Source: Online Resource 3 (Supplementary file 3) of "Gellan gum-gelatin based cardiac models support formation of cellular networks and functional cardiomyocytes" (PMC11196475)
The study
The authors culture human iPSC-derived cardiomyocytes in 3D in a gellan gum-gelatin hydrogel, alone or with other human cells, and examine cell structure, contraction and calcium handling.

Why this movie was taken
It is the example calcium recording of the cardiovascular multiculture. Adipose stromal cells and GFP-expressing umbilical vein endothelial cells were embedded in the gel, and cardiomyocytes (healthy-donor line UTA.04602.WT) were seeded on top 7 days later. Calcium was imaged at day 14 in mixed cardiac/angiogenic medium. Cells were loaded with Fluo-4, a calcium dye that brightens when calcium rises; the blue-to-green display is probably false colour. GFP in the endothelial cells could add to the signal. Single panel, 20x objective, 37 °C; no electrical pacing is described. Recordings lasted 30 s, but the movie's playback speed is not stated. No clock or scale bar. Recordings were made before and after 1 µM adrenaline; which this is, is not stated. Individual bright patches are not identified.

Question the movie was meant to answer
Does the calcium signal change over time in this culture, where and with what timing, and is there any movement?

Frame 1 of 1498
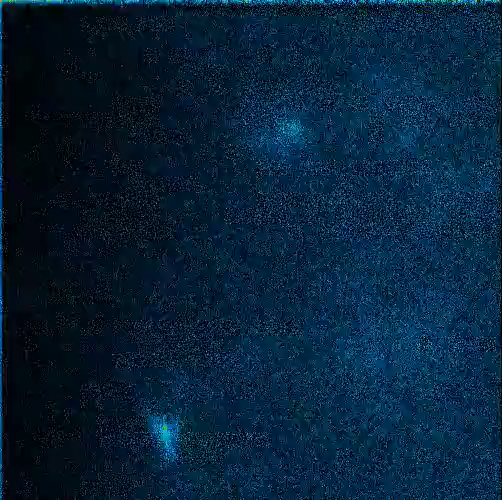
Cardiomyocytes derived from human iPSCs sit on a soft gellan gum-gelatin gel that already holds adipose stromal cells and endothelial cells, which in angiogenic cultures like this can assemble into vessel-like networks. In a spontaneously beating cardiomyocyte, each action potential opens L-type calcium channels; the entering calcium triggers ryanodine receptors to release more from the sarcoplasmic reticulum, and calcium bound to troponin lets the myofilaments shorten. SERCA and the sodium-calcium exchanger then clear it so the cell relaxes. Fluo-4 reports the rise and fall, and with no pacing described, any rhythm would come from the cells themselves. The recording tests whether calcium cycles here, whether separate cells fire together, as gap junction-coupled cardiomyocytes do, and whether the gel-borne tissue moves with it.

At this moment most of the field gives only a dim, uneven haze, probably out-of-focus dye and cells at other depths. Two sites stand out: a compact, elongated patch, the brightest, and a fainter, more diffuse one far from it, with a still weaker glow beside the latter. They could be cardiomyocytes at rest or in mid-transient, or endothelial cells carrying steady GFP. One frame cannot separate these; only change over time will.

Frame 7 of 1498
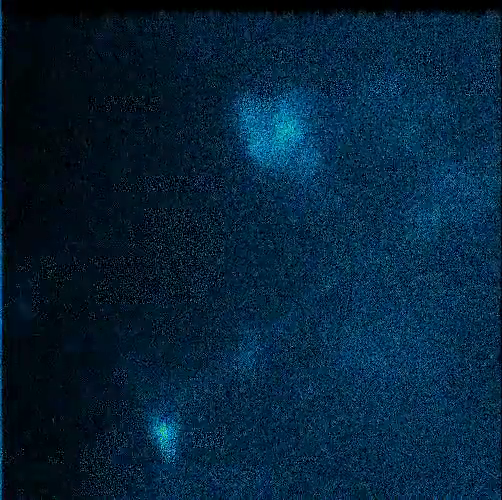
The diffuse site is probably starting a calcium transient. Its Fluo-4 signal climbs and fills a broad, two-lobed area by frame 3, then gains only slightly through frame 7, the fast-rise-then-plateau expected when L-type calcium entry triggers release from the sarcoplasmic reticulum. If the 1498 frames span the 30 s recording, most of the rise took about 40 ms, typical of a cardiomyocyte upstroke. Steady GFP cannot explain it, and the lobed area suggests a small cluster or an out-of-focus cell. The first frame looks encoded differently, so the size of the jump is uncertain until the signal falls and rises again.

The compact, elongated cell stays bright with little change, so it does not clearly share this rise; GFP or sustained high calcium could explain it. Faint glows appear later between the two sites and on the far side of the active one, possibly weak or delayed responses, but they are near the noise. Neither bright site visibly shifts, so contraction is not evident yet.

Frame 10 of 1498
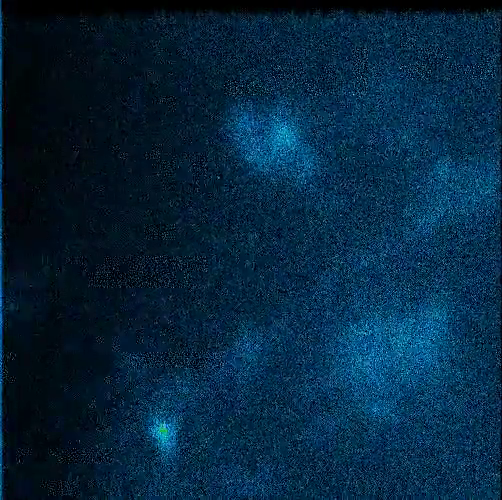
A second, much larger group of cells now raises its calcium. The faint glow near the compact cell and a band on the far side begin to rise by frame 7, and by frame 10 Fluo-4 signal has climbed by roughly half across a broad, irregular area between them. The area's breadth and blurred edges suggest several cardiomyocytes, probably below or above focus. If gap junctions link them to the first site, the later rise could be a conducted beat, and on the 30 s assumption the lag would be roughly 0.1 s. Independent pacemaking is equally possible, and compression may refresh dim regions in steps, so neither the exact lag nor its cause is secure.

The first site has dimmed modestly and its upper margin has receded. SERCA and sodium-calcium exchange may be starting to clear its calcium. Its bright core has also shifted slightly toward the compact cell, by about 1% of the field width, so contraction, here or nearby, may already be moving it. The compact cell's core gains only slightly and moves very little, so it still shows no clear transient.

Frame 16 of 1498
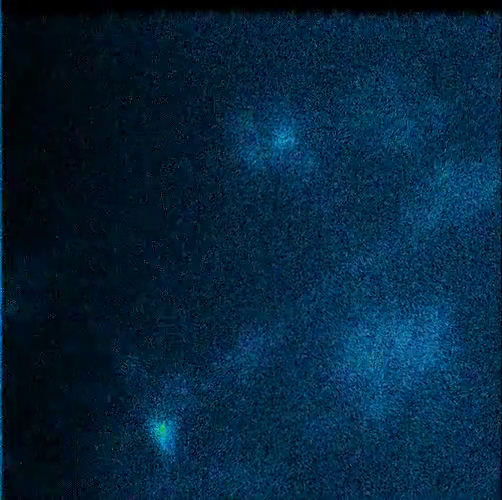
The first site is now clearing its calcium, which completes the rise and most of the fall of a probable cardiomyocyte transient. Its Fluo-4 signal drops sharply between frames 10 and 13, then changes little through frame 16. The surrounding lobes lose most of their brightness while a small core persists, probably resting dye or GFP in a cell there. SERCA and sodium-calcium exchange would produce such a decline. On the 30 s assumption, however, rise to near-baseline takes only about 0.2 s, short for iPSC-derived cardiomyocytes (half-width near 0.8 s in one slowly beating healthy line, PMC5754453), and the image texture is refreshed at the same step, so the speed of decay is uncertain.

The broad area does not follow this fall. It stays well above its level at frame 7 and dims only slightly, as a beat that started later would. The first site's core keeps moving toward the compact cell while its own calcium falls and the broad area's is high, then holds there. That is a small but real displacement, and it could be the first site's own contraction or a pull from the broad area. The compact cell stays bright, fitting GFP or sustained calcium.

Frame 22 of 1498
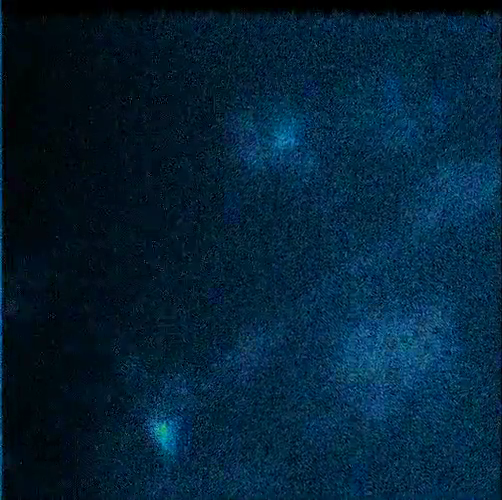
The out-of-focus cells in the broad area are probably lowering their calcium gradually, as SERCA and sodium-calcium exchange would do after a beat. Their Fluo-4 glow fades between frames 16 and 19 and stays lower through frame 22, and the band between this area and the first site dims too. Together with the rise at frame 10, this fits a transient that began after the first site's. The fade is small, though, and blocky compression changes accompany it, so neither its time course nor any coupling to the first site can be settled.

The first site holds its small core with little change and no new rise, so it is probably between beats. That core remains displaced toward the compact cell while the broad area stays raised. The compact cell keeps its bright centre while the haze dims, which argues against a uniform loss of light and still fits GFP or sustained calcium.

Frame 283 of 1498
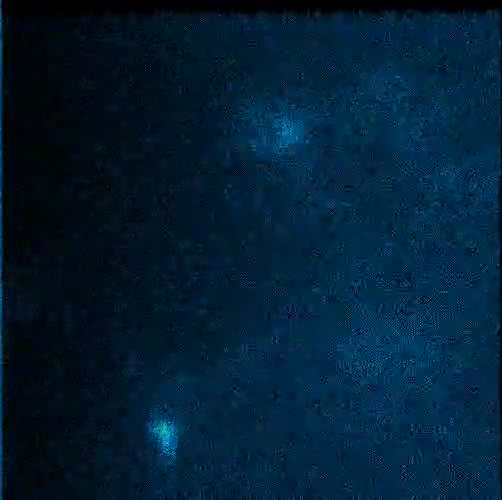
The cardiomyocytes have kept cycling calcium spontaneously for 260 frames, and the two distant groups slowly change order. The first site fires about every 22.4 frames and the broad area about every 21.6, so the first site goes from leading by about 3 frames near 135-200 to trailing by about 2 in the latest cycle. There the broad area, the band near it and the faint streak beside the compact cell gain Fluo-4 signal by frame 268, the first site is high by 271, and all have faded by frame 283. Two pacemakers with slightly different rates would drift like this; conduction at a fixed delay would not, though weak coupling is possible.

The first site is still raised at frame 277 when the broad area is nearly down, largely because it started later.

Faint cells beside the first site brighten at 262-265, before either group, so they probably form a third, separately timed group.

The first site's core shifts toward the compact cell at 274-277, once the broad area is high, and is nearly back by 280, while the compact cell shifts slightly the other way, toward the first site. Tissue movement therefore accompanies the beat, probably contraction. The compact cell keeps its bright core, still fitting GFP or sustained calcium.

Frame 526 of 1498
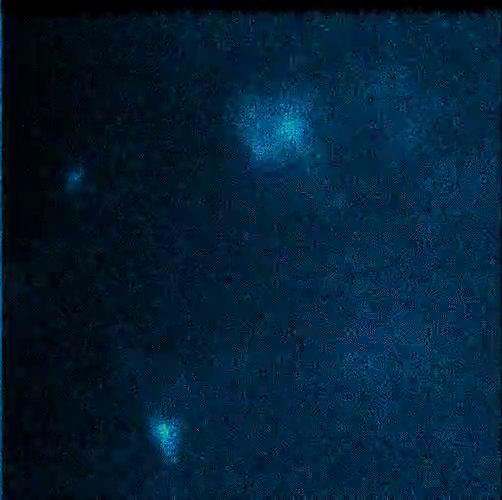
The cardiomyocytes are still beating, and the two groups have slipped to nearly opposite phase. Since frame 283 the first site has fallen steadily further behind the broad area, from about 2 frames to about half a cycle. Now its Fluo-4 signal is already high at frames 499-505 while the broad area is dark. The broad area, the streak running toward it from the compact cell and a patch beyond it brighten together by frame 508, so these three may be coupled. All are low by frame 521. By frame 523 the first site rises again, and it stays high at 526 with the broad area silent. On the 30 s assumption its beats come about 0.5 s apart. A steadily growing lag fits separate pacemakers of slightly different rate better than conduction.

The first site's core moves toward the compact cell at 508-514, as its own calcium falls and the broad area's is high, then returns by 521. With the groups out of phase, this points to a pull from the contracting broad area.

A small glowing spot enters the field from its edge near frame 330 and drifts steadily past the first site, unaffected in brightness by the beats. It is probably a loose cell or debris carried by fluid, not part of the beating tissue.

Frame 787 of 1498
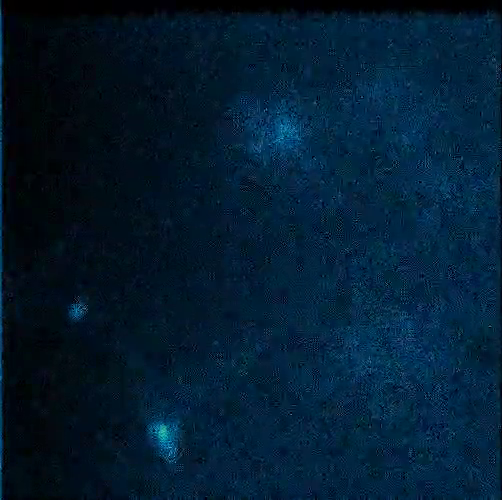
The cardiomyocyte groups are still beating, and the first site again joins just behind the broad area. Between frames 526 and 787 its lag grew until it had dropped one whole beat, so the two groups came back into step near frame 660-690 and then began to separate again. In the latest cycle the streak beside the compact cell and the patch beyond the broad area are already gaining Fluo-4 signal at frame 772 while the first site is low. The broad area is bright by 775, as the first site starts to rise; the first site peaks near 778 and fades only by 784-787. The return of the earlier order is thus a passing phase of the slip, which supports two rhythms with weak or no coupling. The first site's later fade mostly reflects its later start, though its transients are also slightly wider.

The first site's core moves toward the compact cell by 781 and is back by 784-787, while the compact cell moves a smaller distance toward the first site. Both follow the broad area's rise, so its contraction probably strains the surrounding tissue.

The loose spot keeps drifting the same way, more slowly than before. That long drift is not contraction.

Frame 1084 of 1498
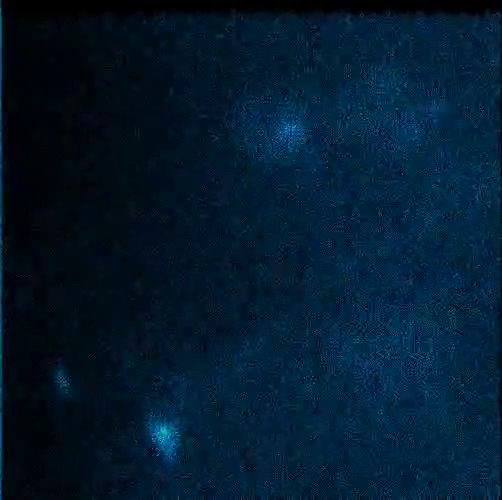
The cardiomyocyte groups are still beating, and the first site now fires level with the broad area or slightly ahead. Its Fluo-4 signal is already high at frame 1063 while the broad area and the patch beyond it are still rising. Both sites are high by 1066 and mostly down by 1076. Since frame 787 the first site's lag has again grown through a full cycle, which fits two pacemakers drifting in and out of phase, or weak coupling, better than fixed conduction. Both rhythms have also slowed, the first site more (about 24 frames per beat, from 22.4 early on) than the broad area (22.5, from 21.6).

As these groups fall quiet, faint cells beside the first site brighten from 1078 and are fading again at 1084, probably a separately timed group.

The first site's core moves toward the compact cell by 1066-1072 and returns by 1075-1078, and the compact cell moves slightly toward the first site. Because the groups beat together here, this cycle alone cannot say which one contracts; earlier out-of-phase beats favour the broad area. The compact cell stays bright, and the loose spot has drifted further.

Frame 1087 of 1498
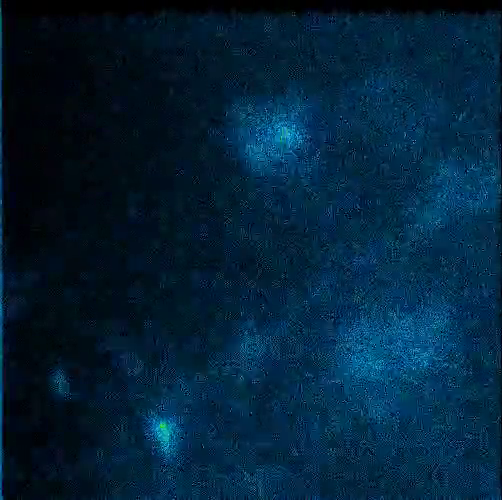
The cardiomyocyte groups fire another beat, this time nearly together. From rest at frame 1084, the first site, the broad area, the streak near the compact cell and the patch beyond the broad area all show raised Fluo-4 signal by 1086-1087. L-type calcium entry triggering sarcoplasmic release would give such a rapid rise. The previous beat began about 24 frames earlier in the first site, or roughly 0.5 s if the frames span 30 s. Two successive near-synchronous beats fit weak coupling, or pacemakers with similar rates drifting slowly. Compression refreshes the whole picture at this step, so the order of onset cannot be read.

The faint cells beside the first site, raised just before, do not join the rise and become less distinct, which supports separate timing for them.

The first site's core and the compact cell both begin to shift toward each other, as in earlier beats, probably the start of contraction. The compact cell also looks brighter, but the refresh and the streak's glow around it could explain that, so it still shows no clear transient.

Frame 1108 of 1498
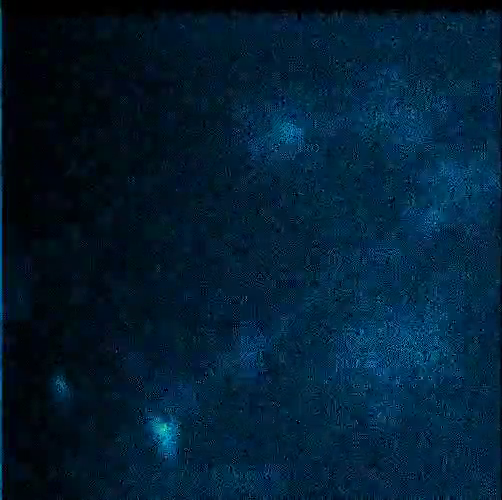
The cardiomyocyte groups complete one beat and begin the next, and the two groups fall out of step again. Fluo-4 signal stays high in the broad area, the streak and the patch beyond through frame 1090, then falls by 1096 and is close to rest by 1101. These three brighten together again by 1108, while the first site stays low. Their interval is about 22 frames, roughly 0.4 s if the frames span 30 s, shorter than the first site's recent 24. A lag reappearing this soon after near-synchronous beats fits slightly different pacemaker rates or weak coupling.

The first site again outlasts its neighbours, still raised at 1096, although both started together. Its transient is therefore slightly longer, and somewhat slower calcium removal there is plausible.

The faint cells beside it are raised again at 1108, about 28 frames after their previous rise. That interval is longer than either group's, so their overlap with the broad area here is probably coincidence and a third rhythm is likely. The first site's core and the compact cell move back apart as calcium falls, consistent with relaxation. The compact cell stays bright.

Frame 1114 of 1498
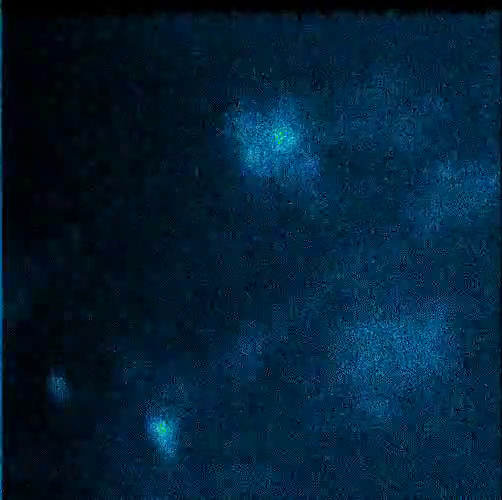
The first site now fires its own beat, trailing the broad area. Its cells are still low at frame 1108 while the broad area is rising. Their Fluo-4 signal climbs at 1110, fills the lobes by 1113 and holds at 1114, the quick upstroke expected of triggered sarcoplasmic release. Over the last three beats the first site has gone from slightly ahead, to level, to a few frames behind. That steady slip fits two pacemakers, with the first site cycling slightly more slowly (roughly 24 frames against 22), better than conduction at a fixed delay. Weak coupling remains possible.

The faint cells beside the first site dim as it brightens, so they are again out of step with it.

The first site's core shifts progressively toward the compact cell, which itself shifts slightly toward the first site. The broad area's calcium is high throughout this movement and began to rise first, so its contraction may be pulling both, although the first site's own contraction could contribute. The compact cell remains bright with no clear transient. The loose spot drifts on slowly.

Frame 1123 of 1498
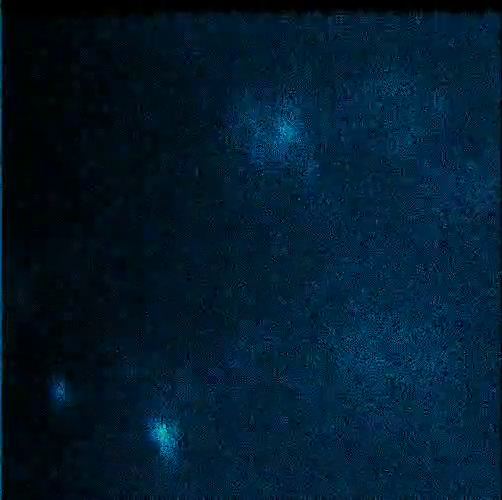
Both cardiomyocyte groups now clear their calcium, in the order they fired. In the broad area, Fluo-4 signal is already dropping at frame 1117 and is near rest by 1120, and the streak and the patch beyond fade with it. The first site stays bright at 1117, dims at 1120 and is mostly down by 1123. SERCA and sodium-calcium exchange would drive both declines. The first site's late fall roughly matches its late start, so this beat needs no slower calcium removal there.

The first site's core moves back away from the compact cell, and the compact cell returns too. The return begins by 1117, as the broad area's signal falls and before the first site has dimmed, so it fits relaxation of the broad area better than of the first site.

The faint cells beside the first site also lose signal and are back near rest by 1120-1123, having risen before the others. The compact cell dims slightly, probably because the overlying streak's glow fades, and shows no clear transient of its own.

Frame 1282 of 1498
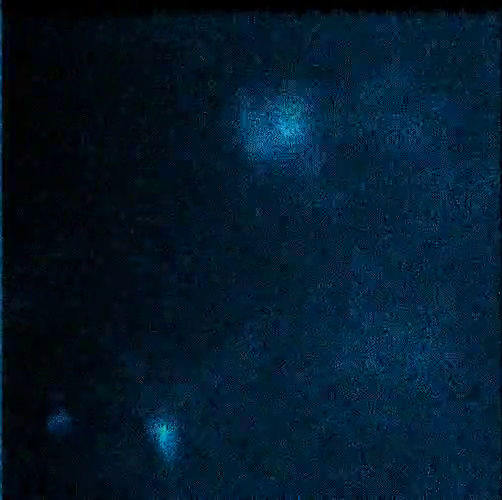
The two cardiomyocyte groups still beat spontaneously but are now almost in opposite phase. The first site is high in Fluo-4 signal at frames 1258-1264 and falling at 1266, just as the broad area, the streak and the patch beyond rise together. These three clear their calcium by 1279, before the first site fires again by 1282. The lag of roughly 15 frames, up from about 3 around frame 1110, has built up at nearly 2 frames per beat over the cycles between. That supports two pacemakers with different rates, and weak or absent coupling between them. The faint cells beside the first site brighten alone at 1276, between the two groups' beats, in keeping with a third rhythm.

The offset also bears on movement. The first site's core shifts toward the compact cell at 1267-1273, while its own calcium is falling or low and the broad area's is high, then returns by 1276-1282. During its own transient at 1258-1264 it stays at rest. A pull from the broad area's contraction, through gel or linked cells, is therefore much likelier than contraction of the first site itself. The compact cell shifts slightly in the same cycle, so the strain probably spreads across the tissue.

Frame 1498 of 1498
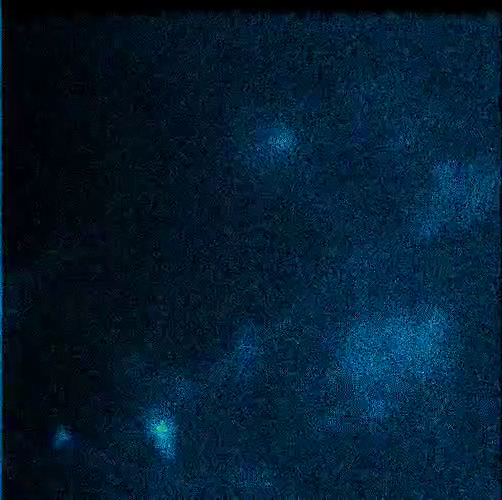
The two cardiomyocyte groups keep beating to the end at their own rates, and the first site again trails. At frame 1477 both are high in Fluo-4 signal; the broad area clears by 1480, while the first site fades only over 1483-1490. That lag of roughly 6 frames, after about 15 near frame 1280, comes from continued slipping past a full cycle, with the groups back in step near 1355-1380. Two weakly coupled or uncoupled pacemakers remain the best reading.

In the final beat, the streak and the patch beyond brighten by 1492, before the broad area is bright at 1495. A lead of about one frame recurs on average through the movie, so excitation may reach the broad area from the strand that joins streak and patch, though compression limits confidence.

The first site's core moves toward the compact cell at 1495-1498, with its own calcium low and the broad area's high. It also moves back through 1480-1483 while its own calcium is still raised. This strengthens the case for a pull from the contracting broad area. The compact cell makes a smaller matching shift and remains bright without a clear transient. The loose spot has almost stopped drifting, as if settling.

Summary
Human iPSC-derived cardiomyocytes on this gellan gum-gelatin co-culture probably pace themselves. In such cells, L-type calcium entry triggers sarcoplasmic release and contraction, and SERCA and sodium-calcium exchange then clear the calcium. Fluo-4 shows uninterrupted transients in two separated groups and weaker ones in faint cells beside the first site. The first site beats about every 23.4 frames (64 beats), the broad area, streak and patch about every 22.2, and the faint cells about every 26. Amplitude is kept in both main groups while the background dims, probably from bleaching. All three rhythms slow: the first site from about 22.4 to 24.3 frames, the broad area from 21.6 to 22.7, the faint cells from about 25 to 28. If the 1498 frames span 30 s, the main groups beat about 120-140 times per minute, with transients about 0.18 s wide at half height. Compression hides timing in the first 60 or so frames.

The first site's lag behind the broad area grows through every phase, about three full cycles in all, with the groups in step near frames 220-300, 660-780, 1060-1090 and 1350-1400. Two slightly different pacemakers, weakly coupled or uncoupled, best explain this. The compact cell stays bright without a transient of its own: the glow around it pulses more than its core does.

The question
Calcium changes over time, and the movie shows this clearly: compare the first site at frames 787 and 1114, and see the repeated kymograph stripes. Where and when is answered largely. Two groups beat out of step (499-526, 1261-1282) and sometimes together (1063, 1087), but blurred, compressed signal hides exact onsets and cell boundaries. Movement is present: in every measurable beat of the broad area, the first site's core shifts toward the compact cell by nearly 2% of the field width and returns, and the compact cell shifts less, roughly toward the first site. The loose spot's long drift is not contraction. Cell types, absolute rate, calcium concentration and any adrenaline effect cannot be judged from this recording alone.

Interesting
First, the groups slip through each other's phase while each stays regular. This could mean a gap in gap junction coupling, perhaps where non-myocytes or gel separate them. The slip was slower near synchrony early on, a weak hint of residual coupling. I am confident of the slip and unsure of its cause. Mapping voltage while pacing one group, then staining connexin-43 and troponin, would test it.

Second, the movement follows the broad area's calcium and not the first site's: the core moves even when its own calcium is low (1267-1273, 1498) and rests during its own transient (1258-1264). It follows the calcium rise by only a frame or so, as contraction follows calcium in such cells (PMC5754453). A group that fires on its own is thus probably pulled mechanically by its neighbour. Confidence is fairly high for the timing, moderate for the cause; tracking beads in the gel, with and without blebbistatin, would test it.

Third, the rate is fast and slowly falling. Two other calcium recordings from this study, with the same frame count, beat about every 61 frames, and healthy-line cells in one earlier study averaged 22 beats per minute (PMC5754453). Culture type, adrenaline, temperature or light exposure could contribute; I cannot choose. Paired recordings before and after adrenaline in the same field would help.

Fourth, the compact cell stays bright beside beating tissue. It could be a GFP-expressing endothelial cell or a cell with sustained high calcium; a spectrally separate calcium dye and CD31 staining would decide.

